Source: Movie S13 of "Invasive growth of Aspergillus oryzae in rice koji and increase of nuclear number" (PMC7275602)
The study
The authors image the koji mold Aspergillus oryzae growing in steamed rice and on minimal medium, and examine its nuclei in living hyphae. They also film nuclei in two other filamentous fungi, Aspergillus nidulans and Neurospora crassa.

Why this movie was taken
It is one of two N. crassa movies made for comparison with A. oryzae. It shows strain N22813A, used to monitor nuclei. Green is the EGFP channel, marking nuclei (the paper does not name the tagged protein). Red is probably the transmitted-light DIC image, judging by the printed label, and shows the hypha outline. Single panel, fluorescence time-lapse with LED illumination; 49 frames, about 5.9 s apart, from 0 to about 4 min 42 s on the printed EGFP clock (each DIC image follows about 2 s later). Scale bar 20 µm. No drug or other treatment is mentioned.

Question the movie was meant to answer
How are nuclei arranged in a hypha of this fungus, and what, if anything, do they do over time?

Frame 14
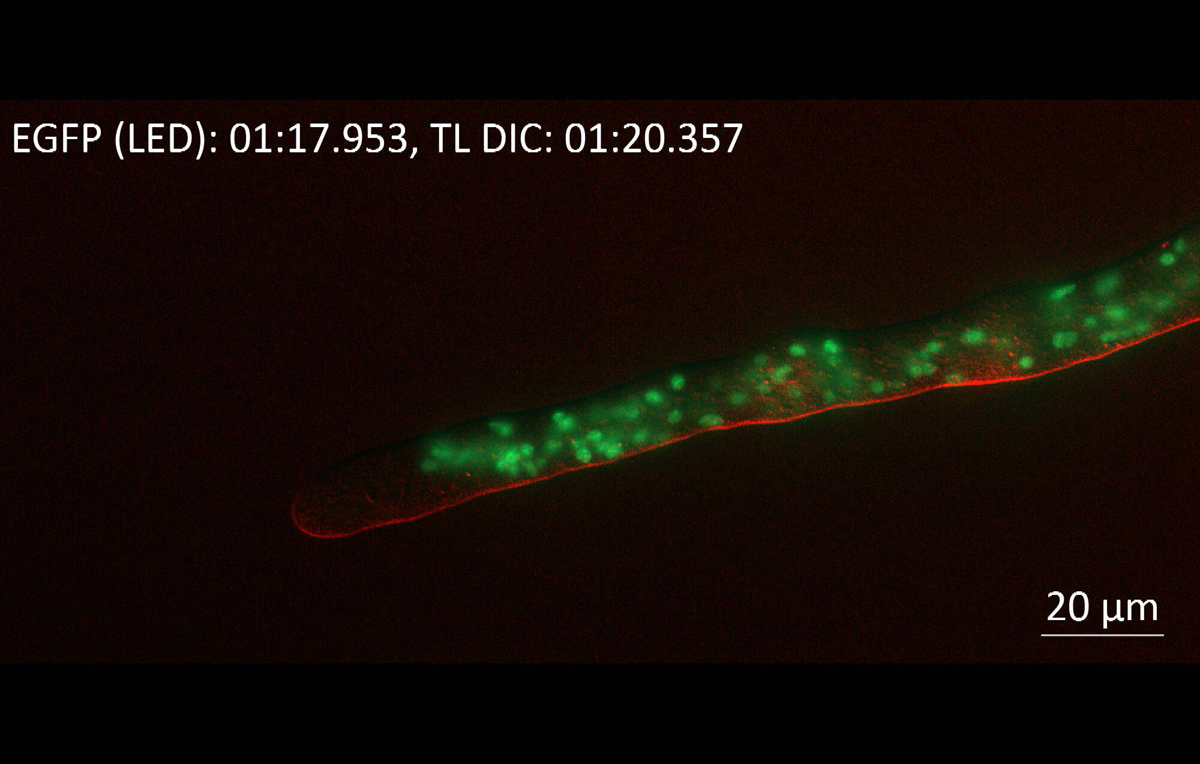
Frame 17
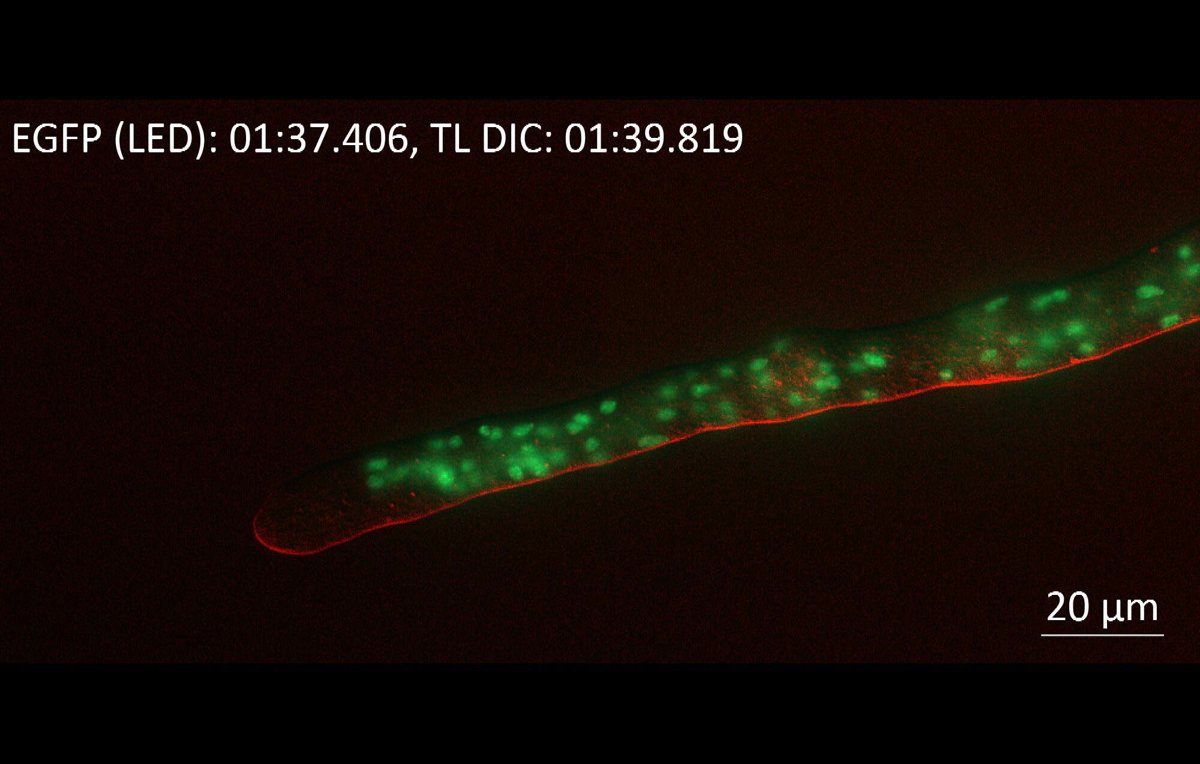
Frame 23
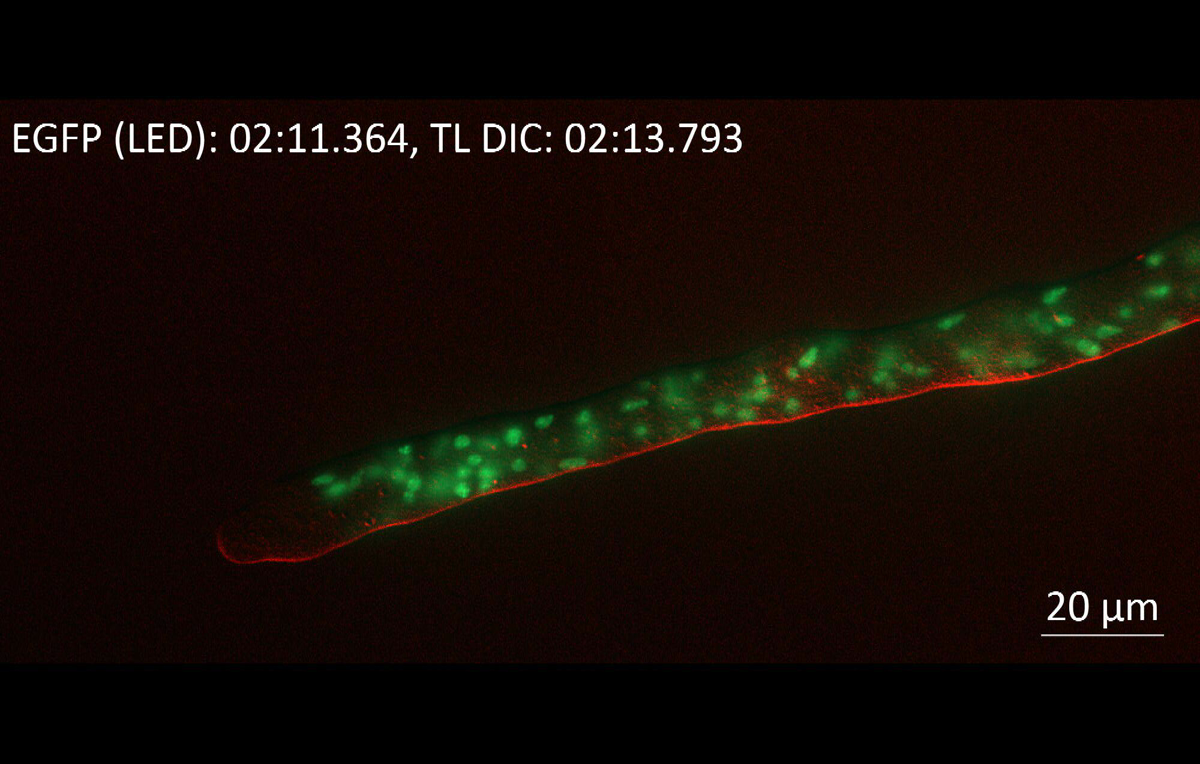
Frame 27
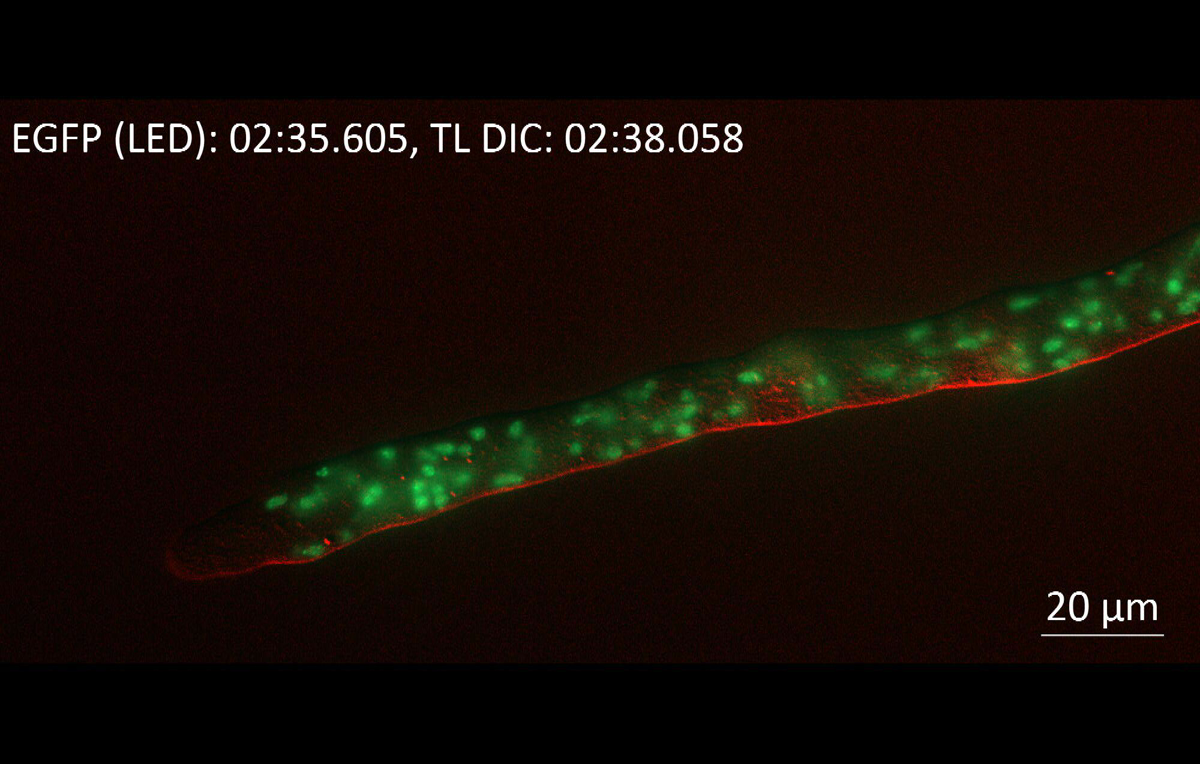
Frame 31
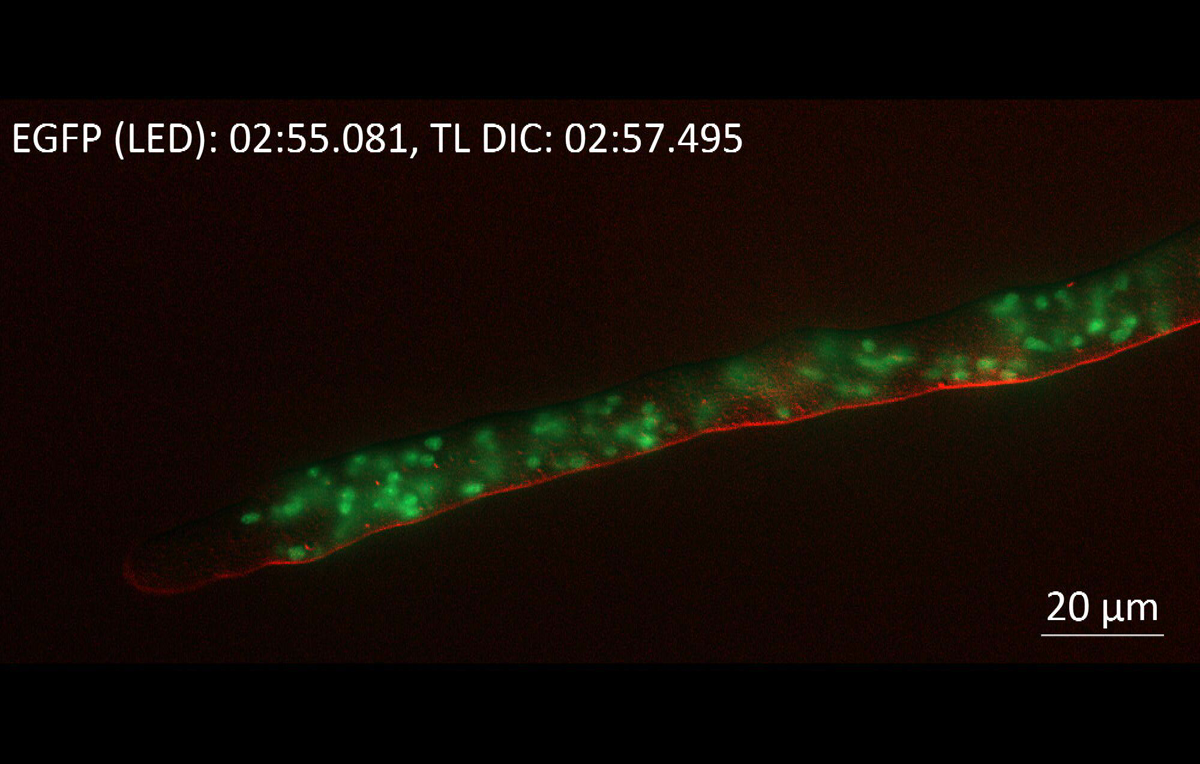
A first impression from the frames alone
A growth stall swells the apical dome, and the restart is narrower and redirected, leaving a permanent kink. The older bulges may record earlier stalls.. Seen: extension falls to about 7–9 µm/min from 1:42 to 2:06 and the dome widens to nearly 13 µm. A narrower tip then leaves at a slightly different angle, and the kink stays in the wall to the end. Two older wide stretches with bowed upper walls were already present further back. Established: a Spitzenkörper that weakens or moves off centre broadens or redirects a tip. Inference: each bulge marks a past stall, so hyphal shape would be a record of pulsed growth. That shape may then slow nuclei later, since nuclei stalled at both older bulges.

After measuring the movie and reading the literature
A growing mould tip pauses, bulges, restarts narrower
In one filmed event, a bread-mould hypha that was already widening slowed to about a third of its speed, reached its widest and restarted about 30% narrower, leaving a lasting bump; the cause is untested, but two hyphae in a second movie paused and restarted nearly together, so handling or light may be involved.

This rests on one filmed event in one hypha. The tests that would settle its cause, a tip-machinery marker and a dark control, cannot be run on these files.

A hypha lengthens by adding wall at its tip, so its outline can preserve the tip's past behaviour. The first reader saw the tip stall, swell and restart narrower, leaving a kink. That core is real, but the order of events differs.

By the printed times, the tip advanced at 18-26 um/min for 70 s, dipped to 8-10, recovered to about 20, slowed again to 6-12 from 100 to 129 s, then resumed at 16-26. It slowed twice and never stopped. Only the second slow spell left a neck. The dome, measured 12 um behind the tip, was 13 um wide at that time; the tube that followed was about 10 um. An old, unchanging bulge varied by only about 0.6 um with focus, so a 4 um step lasting to the end is not a focus effect. The turn is small, about 4 degrees and soon reversed; the visible kink is mostly a neck.

Swelling did not simply follow the stall. About half of the dome's widening, 9.7 to 11.3 um, came at full speed before any dip, and the tube widened again after the restart without one. On the other side, widening was somewhat quicker during the slow period, so slowing may add to it. Temporary loosening of the tip's secretion machinery, then refocusing into a narrower point, would explain this, but that is inference.

Of two older bulges, one clearly shares the new one's steeper tip-side slope; the other is within error. Nobody filmed either forming, so reading them as past stalls is untested. Nuclei did not stop there.

In companion movie S12, both measured hyphae sit almost still for the first 70-80 s, restart nearly together and bend. The upper is clear, the lower less so, and swelling could not be measured. A shared cause such as mounting or light is plausible. Against it, here the tip grew normally for 70 s first and older bulges already existed.

The paper uses these movies only for nuclear arrangement. The nearest work I opened shows Neurospora tips expanding evenly as the Spitzenkörper disappears, and links intermittent loss to bumpy mutant hyphae; obstacle collisions give a similar bulge within about two minutes. This is a clear example of known behaviour. What remains new is only that much of the widening preceded the slow-down, once.

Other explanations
(1) Illumination, coverslip or medium shock (about 50% as a contributing trigger; compatible with the best explanation). For: in Movie S12 the upper tip stays at x=487-488 for the first 70 s and the lower front, a mixed wall/nuclei track, creeps 510 to 502; both advance from about 80 s. Two hyphae together suggest a shared external cause. Against: in S13 the tip grew normally for the first 70 s, and the two older bulges predate the recording. No dark control.
(2) Aborted or incipient apical branching (15%). For: apical branching starts with rounding and slower extension, and the S12 upper hypha buds a side branch close to its kink. Against: only one tip emerges in S13.
(3) Touching an obstacle or changing depth (15%). For: the tip wall blurs just after the restart, so the tip may have tilted in z. Against: no obstacle is visible and widening starts more than 60 s earlier.
(4) Ordinary fluctuation of width and speed without causal link (15%). For: one event cannot give a correlation, and 1 of 2 slow spells left no neck. Against: the restart is abrupt and coincides with the neck.
(5) Pure focus artefact (3%). Focus error about 0.6 um against a 4 um step that persists.
Side claim that nuclei stalled at older bulges: not supported in 2 of 2 bulges. Green features move at 26 and 33 um/min there against 34-41 between them, roughly as expected in a wider tube; the later correlations are weak.

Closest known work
NEAREST: PMC3365027 (opened, passages), N. crassa coronin. When tip polarity is transiently lost and expansion becomes isotropic, the Spitzenkörper retracts and disappears; in the coronin mutant, alternating polarised and isotropic growth is offered as the cause of bumpy hyphae. Same: a bulge as a record of interrupted polarity. Differs: the bumpy outline is the mutant's, wild type being described as smooth; here an otherwise normal reporter strain. Left as new: only the timing, that about half the widening precedes any slow-down, in one event.
PMC6613077 (opened, passages): N. crassa in microfluidics. After head-on collision the Spitzenkörper shrinks, the apex bulges and new tips form after about 2 min; apical branching on agar shows rounding and reduced extension. Differs: obstacle or two tips.
PMC8092280 (opened, passages): narrow channels make N. crassa tips lose polarity and swell. Differs: confinement, often no recovery.
PMC7389182 (opened, passages): review citing pulsed hyphal elongation (López-Franco 1994). PMC5133687 (opened, passages): review stating the Spitzenkörper determines hyphal direction and morphology, citing Bartnicki-Garcia 1995. Those originals were not opened.
PMC12387980 (opened): endocytic cap to collar in regeneration; no width record found by keyword.

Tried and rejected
First tip tracker locked onto the printed clock; redone within the hypha rows, agreeing at three thresholds. Focus or drift as whole explanation: rejected. Irregular frame timing as cause of the apparent stall: rejected, printed times used. Lasting redirection at the kink: not supported. Regular bulge period: gaps about 83 and 37 um (my arithmetic), no fixed wavelength. Asymmetry as a signature of all three bulges: rejected, clear in 2 of 3 only. Nuclei stopping in old bulges: not found. Swelling in S12: could not be measured (80 px = 50 um, a check, and green glare).

